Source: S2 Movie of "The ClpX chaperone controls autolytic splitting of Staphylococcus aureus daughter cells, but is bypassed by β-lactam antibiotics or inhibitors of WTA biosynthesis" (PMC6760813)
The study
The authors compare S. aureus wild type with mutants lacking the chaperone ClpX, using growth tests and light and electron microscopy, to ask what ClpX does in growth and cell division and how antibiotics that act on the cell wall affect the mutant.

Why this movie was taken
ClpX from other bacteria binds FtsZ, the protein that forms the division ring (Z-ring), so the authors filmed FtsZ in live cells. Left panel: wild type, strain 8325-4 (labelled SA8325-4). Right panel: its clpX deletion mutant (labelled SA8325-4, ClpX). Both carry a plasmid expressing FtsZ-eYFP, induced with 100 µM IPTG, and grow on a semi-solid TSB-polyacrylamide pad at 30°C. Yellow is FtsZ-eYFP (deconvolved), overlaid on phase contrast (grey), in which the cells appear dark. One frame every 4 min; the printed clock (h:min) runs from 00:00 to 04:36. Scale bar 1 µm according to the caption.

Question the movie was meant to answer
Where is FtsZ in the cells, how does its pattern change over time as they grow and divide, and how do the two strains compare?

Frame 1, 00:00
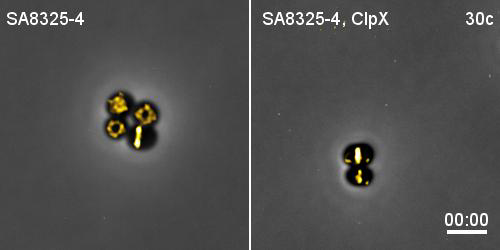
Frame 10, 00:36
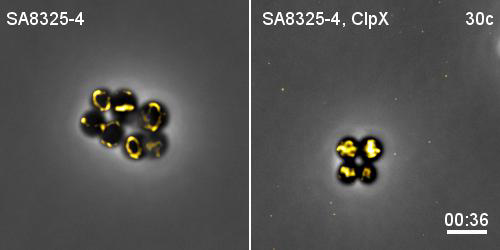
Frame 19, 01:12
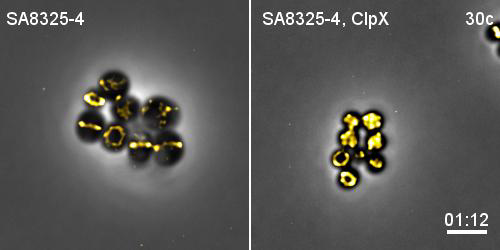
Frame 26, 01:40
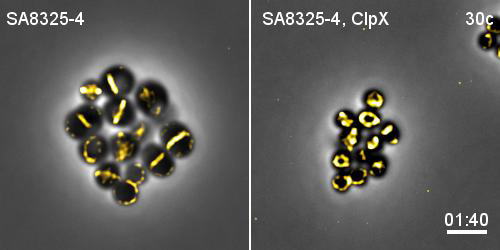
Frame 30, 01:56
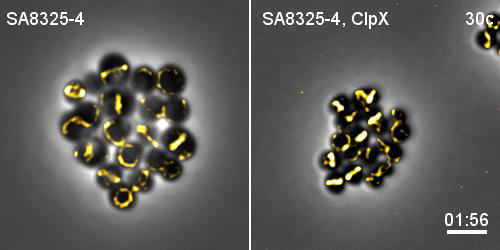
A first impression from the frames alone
Mutant cells become small during the movie, through two rapid divisions followed by a slower round. Seen: founders of both strains cover similar areas, but the mutant goes from two to about eight cells by 00:44 and its cells are then much smaller than wild type; it reaches about 16 only by 01:56. Inference: this is a reductive-division transient, perhaps triggered by moving to the pad at 30°C, with division running ahead of growth until size limits it. The notes treat small size as a standing trait; here it appears within two generations. Founders may simply have been late in their cycle.

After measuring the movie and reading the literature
Mutant staph cells mostly start out small
Bacteria lacking ClpX seem to shrink early in the film, but both starting bodies were about to split and their daughters were already small on average; only the line from the larger of the two founders got modestly smaller, so a general shrinking is not shown.

What cannot be tested comes first. There is one analysable mutant colony with two founders, no image before mounting, no unlabelled cells and no control kept at 37°C. Neither temperature nor any other cause can be judged from this movie.

The first reader's areas and counts hold. At frame 1 the visible mutant and wild-type bodies cover similar areas, and the mutant has eight cells by 00:44. But both mutant bodies (2 of 2) were finishing a division begun before filming, and separated at frame 4. Only the next round is a complete cycle. The four wild-type founders were also in late ring stages, and separated 12-16 min later, mostly with rings face-on, so one daughter probably hid behind the other.

Daughter size is the better measure. Mutant diameters by accepted fits are 21.4 px at frame 5 (4 of 4 cells), 21.1 at frame 14 (6 of 8), 21.0 at frame 24 (9 of 11) and 20.5 at frame 31 (7 of 16); wild type is 25.4-26.8 px. The first change, -0.3 px (95% -2.6 to +1.9), is far from the 4.4 px expected for division without growth. Most of the strain difference is therefore present when the first daughters can be measured.

Some results go the other way. At matched stage one mutant founder had 0.83 of the volume of the only measurable wild-type founder; the other had 0.46. The larger one's line fell from 23.4 to 21.6 px, while the smaller one's did not on accepted fits. Including poor fits, the mean falls about 1 px at every edge threshold. Total volume rose 1.73-fold over a cycle that took 32 min in 4 of 4 cells, against about 52 min for the earliest wild-type cells. A mild fall in the line of the larger founder is compatible with a transient, but equally with an unusually large cell returning to the mean.

The slow third round is partly a counting effect: two left-hand cells closed face-on rings at frames 17-18 yet showed side-by-side daughters only near frame 30. Colony area did not lag (doubling 49 min, wild type 57).

The source reports clpX cells as smaller at 30°C and 37°C, and Fig 6A appears to show these cells going from four to eight. S6 Fig, S3 Fig, Fig 4 and the tables give no size time course. The nearest other paper opened ties small ClpXP-deficient cells to Sle1.

Conclusion: mainly a known standing trait seen through founders about to split; a true transient about 12%.

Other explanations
1) Reductive-division transient after 37°C to 30°C (about 12%). For: S2 cells were grown at 37°C and spotted directly; one 32-min cycle in 4 of 4 cells; 1.73-fold volume; the larger founder's line shrinks; all-fit means fall about 1 px. Against: no clear fall in accepted fits; the smaller founder's line does not shrink on accepted fits and already started at 0.46 of WT; small size at 37°C too per the paper. No pre-shift size or unshifted control, so the cause is untested.
2) Early daughter separation through high Sle1: a published mechanism for small ClpXP-deficient cells, compatible with the standing trait. In Fig 4 septated, unseparated cells are about 4% of clpX vs 15% of WT at 30°C but similar at 37°C (read from bars). Untested in this movie.
3) FtsZ-eYFP at 100 µM IPTG drives extra division (about 4%): WT division defects were seen above 50 µM, but both panels were induced; no unlabelled control.
4) Optical effects: z-stacking and halo. They account for area jumps (1593 to 2227 px, frames 10-12) and part of the slow round, and they add uncertainty to every diameter. About 2% as the whole explanation.

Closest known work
Nearest: PMC6760813 (source, opened): same movie and the small size as a fixed-time measurement. PMC7187620 (opened at passages): ClpX_I265E JE2 cells smaller at 37°C, dependent on Sle1, which speeds daughter separation; different strain and allele, fixed cells. PMC4981727 (opened at passages): cites small clpX cells and shows slow growth at 30°C; no single-cell size over time. PMC12443321 (opened at passages): cxaR mutant, size comparable to WT; different gene. PMC3115834 (abstract only): E. coli YgjD depletion lowers size at division over generations; different organism. Left as new after these: only a possible mild size fall in one of two founder lines, not established.

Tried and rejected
Watershed counts merge and split cells; only total areas used. Area per cell is biased by stacking. Circle fits: many crowded cells rejected (7 of 16 accepted at frame 31), so late means favour edge cells; WT frame-7 fits all failed. First WT founder ellipse used a wrong position and was discarded; redone in a check, where frames 5 and 7 fit poorly and only the frame-6 value is used. My earlier statement that WT founders were mostly at earlier, mixed stages was wrong: all four are in late ring stages. Likewise, only one of the two mutant founders has a full-width bar. S1 inscribed circles fail where they cover two cells; the T=0 oxacillin panel falls 9.9 to 8.1 px and WT 11.8 to 10.4 px over 54 min, which goes with founder division and is not mutant-specific. The 1 µm bar seems too short: 40 px is about 1.8 µm from the published volume, so sizes are in pixels.

